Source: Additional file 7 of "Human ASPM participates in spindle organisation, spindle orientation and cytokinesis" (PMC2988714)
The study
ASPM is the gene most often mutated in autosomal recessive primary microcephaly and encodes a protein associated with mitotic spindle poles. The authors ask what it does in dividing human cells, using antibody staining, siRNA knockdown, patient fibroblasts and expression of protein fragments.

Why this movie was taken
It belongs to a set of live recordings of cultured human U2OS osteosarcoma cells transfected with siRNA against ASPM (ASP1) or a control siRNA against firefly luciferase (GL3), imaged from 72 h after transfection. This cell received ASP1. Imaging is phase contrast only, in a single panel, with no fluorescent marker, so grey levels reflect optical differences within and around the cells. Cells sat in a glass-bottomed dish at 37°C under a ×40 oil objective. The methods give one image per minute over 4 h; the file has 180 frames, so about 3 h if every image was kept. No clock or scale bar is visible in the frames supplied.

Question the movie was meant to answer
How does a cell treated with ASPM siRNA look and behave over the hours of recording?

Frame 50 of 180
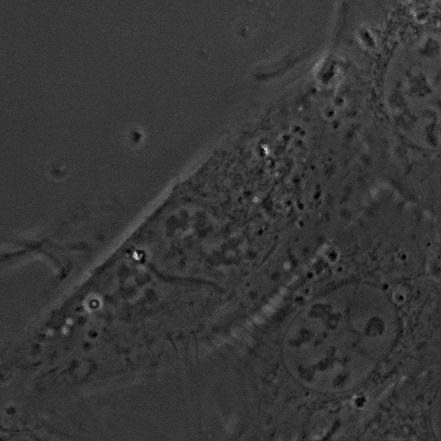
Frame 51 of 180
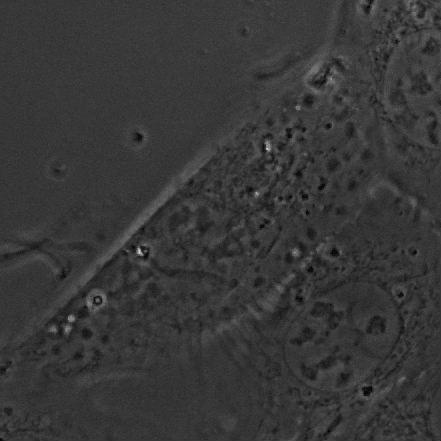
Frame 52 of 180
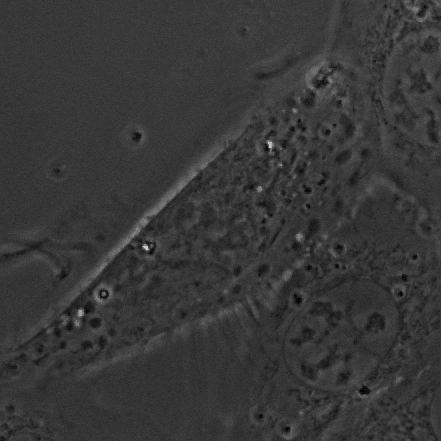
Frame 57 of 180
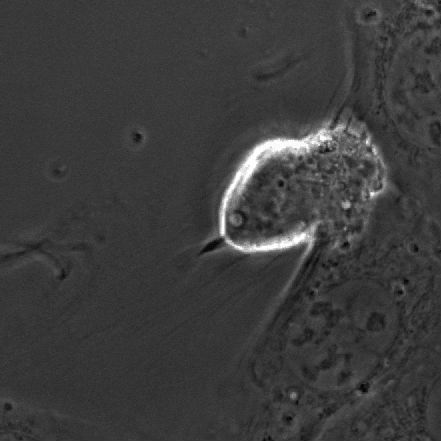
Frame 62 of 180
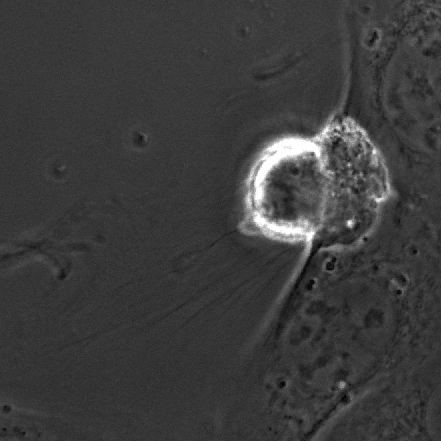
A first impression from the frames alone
The cell takes a three-step path: fast rounding, partial respreading without division, then blebbing. Seen: the spread cell becomes compact by about frame 62, its dome sinks and the margin extends by 77-93 into an angular, partly spread shape, and only then do blebs cover the margin (98-99). No furrow, plate or separating masses can be resolved. Known: direct apoptosis usually runs from rounding into blebbing, while mitotic rounding usually ends in division or in flattening at slippage. Inference: two contractile episodes with a real relaxation between them suggest two triggers, for example adhesion loss or a very short abortive mitosis, followed by a separate death or stress programme. A delayed response after an abnormal mitotic entry is the reading most relevant to ASPM, but it is unproven.

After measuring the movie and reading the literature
Dying cell shifts shape but barely respreads
In one film, a two-nucleus cell treated to remove ASPM collapses to one side, slides and reshapes for about half an hour with at most a small regain of area, and then blebs, which fits a single death process better than two separate contractions with a recovery between them.

What cannot be tested comes first. There is one dying cell in one film, with no death, DNA or nuclear envelope marker, and neither of the two other films shows a death. Cause, and any link to ASPM, are therefore untested.

The cell starts spread, with two closely apposed nuclei containing nucleoli. Its lower margin retracts by frames 47-49, the nuclear outlines fade at 50-53 as it thickens, and it is compact by 57-60. One half stands up as a bright dome; the other, rich in granules, stays flat beside its neighbours. That the dome holds the nuclei is inference.

The first reader saw it sink, respread and then bleb. The reshaping is real. A thin lower edge advances about 35 px during frames 60-75 while the upper edge retracts about 55 px. By frame 93 the cell has gained 5,186 px of new ground and lost 3,961 px, so it mostly shifts. Net area does rise, from 14,387 px at 62 to 16,220 at 74, about three standard deviations of tracing error, then declines to 15,612 at 93. This goes partly against my reading, but it restores only about 6% of the area lost in the collapse.

The other films show what real respreading looks like. After a control division and a failed ASP1 division, nearly all the bright halo disappears; here it dips by 18% and returns. So a true relaxation between two contractions is not supported. Blebs also begin earlier than reported, small at 90-91 and clear at 94-95, with a rim lifting at 66-72.

Was it an abortive mitosis? Both mitotic films (2 of 2) show a rounded phase of about 20 frames or more, then a division attempt and large spreading. This cell shows none of these. Yet the S6 cell also keeps nucleoli until it rounds and is lopsided for a time, so a small chance remains.

The simplest account is one apoptotic programme: partial detachment, uneven contraction with some remaining adhesion, then blebbing. Cleaved ROCK1 is known to drive both contraction and blebbing, and partly attached, irregular apoptotic cells are described.

The paper already labels this cell apoptotic, and Figure 4A shows the dome at T60 and the angular, ragged cell at T98. What is left is a small, brief edge advance in a single cell, which is ordinary and of low interest.

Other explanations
1. Short abortive mitosis, then death (about 10%). For: in S6 nucleoli stay visible to within 1-3 frames of rapid mitotic rounding, and that mitotic cell is also lopsided at 107-116 with a lobe at 126, so neither visible nucleoli nor an uneven outline excludes mitosis. Against: both mitotic films (2 of 2) then show a rounded phase of about 20 frames or more and a division attempt and large spreading; here the dome lasts about 15-19 frames with no plate or furrow.
2. Adhesion loss first, separate death programme later (about 10%). For: edge release comes first and a small spread follows. Against: no spread state is regained. One film without markers cannot separate it from the best reading.
3. Focus or tilt alone makes the respreading (about 5%). For: debris-dot sharpness falls about 20% (1.12 at 66 to 0.88 at 106), and neighbour nuclei blur by eye. Against: a second debris patch does not blur (0.80 to 0.98), and the edge moves laterally. Focus may still contribute to the look of the sinking dome.
4. Neighbour pushing or withdrawing is not excluded as a contributor: neighbour granules gather along the moving edge.

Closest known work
Nearest opened: PMC2988714 (source), same cell and stages, called apoptosis. Left as new: only the unmeasured edge advance and small area gain between T60 and T98.
PMC5713361 (opened, passages; review): round apoptosis with partial detachment, contraction and blebbing, and irregular apoptosis with fast contraction without detachment. Same kinds of shape; differs in drug-induced death, other cell lines, and no rounding-then-respreading step in passages read.
PMC8087448 (opened, passages): caspase cleavage of ROCK1 drives both forceful contraction and blebbing in apoptotic mouse fibroblasts. Same link; no intermediate respreading in passages read.
PMC12384366 (opened, passages): HeLa apoptosis with loss of substrate contact, contraction and blebbing; no respreading in passages read.
PMC4807848 (opened, passages): surface stored in bleb-like protrusions on rounded cells; not about death.
PMC10047693 (opened, passages; ASPM review): repeats the U2OS cytokinesis failure and notes conflicting reports; no such death path in passages read.
PMC10329692 (abstract only): cells can recover from blebbing, so blebbing alone does not prove death.

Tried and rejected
Texture-threshold outlines took in retraction fibres and neighbour granules, so outlines were traced by hand. My first reading, that the area rise was within error, was too strong: vertex-jitter testing makes the rise to frame 74 about 3 SD. Nucleolar visibility and a lopsided outline were both dropped as tests against mitosis because S6 shows both. Focus change as sole cause rejected, although one of two debris patches does lose sharpness. Neighbour-nucleus sharpness dropped as a focus index because the dying cell enters that box. Eight searches found no direct report of respreading between apoptotic rounding and blebbing; these cover titles and abstracts only.

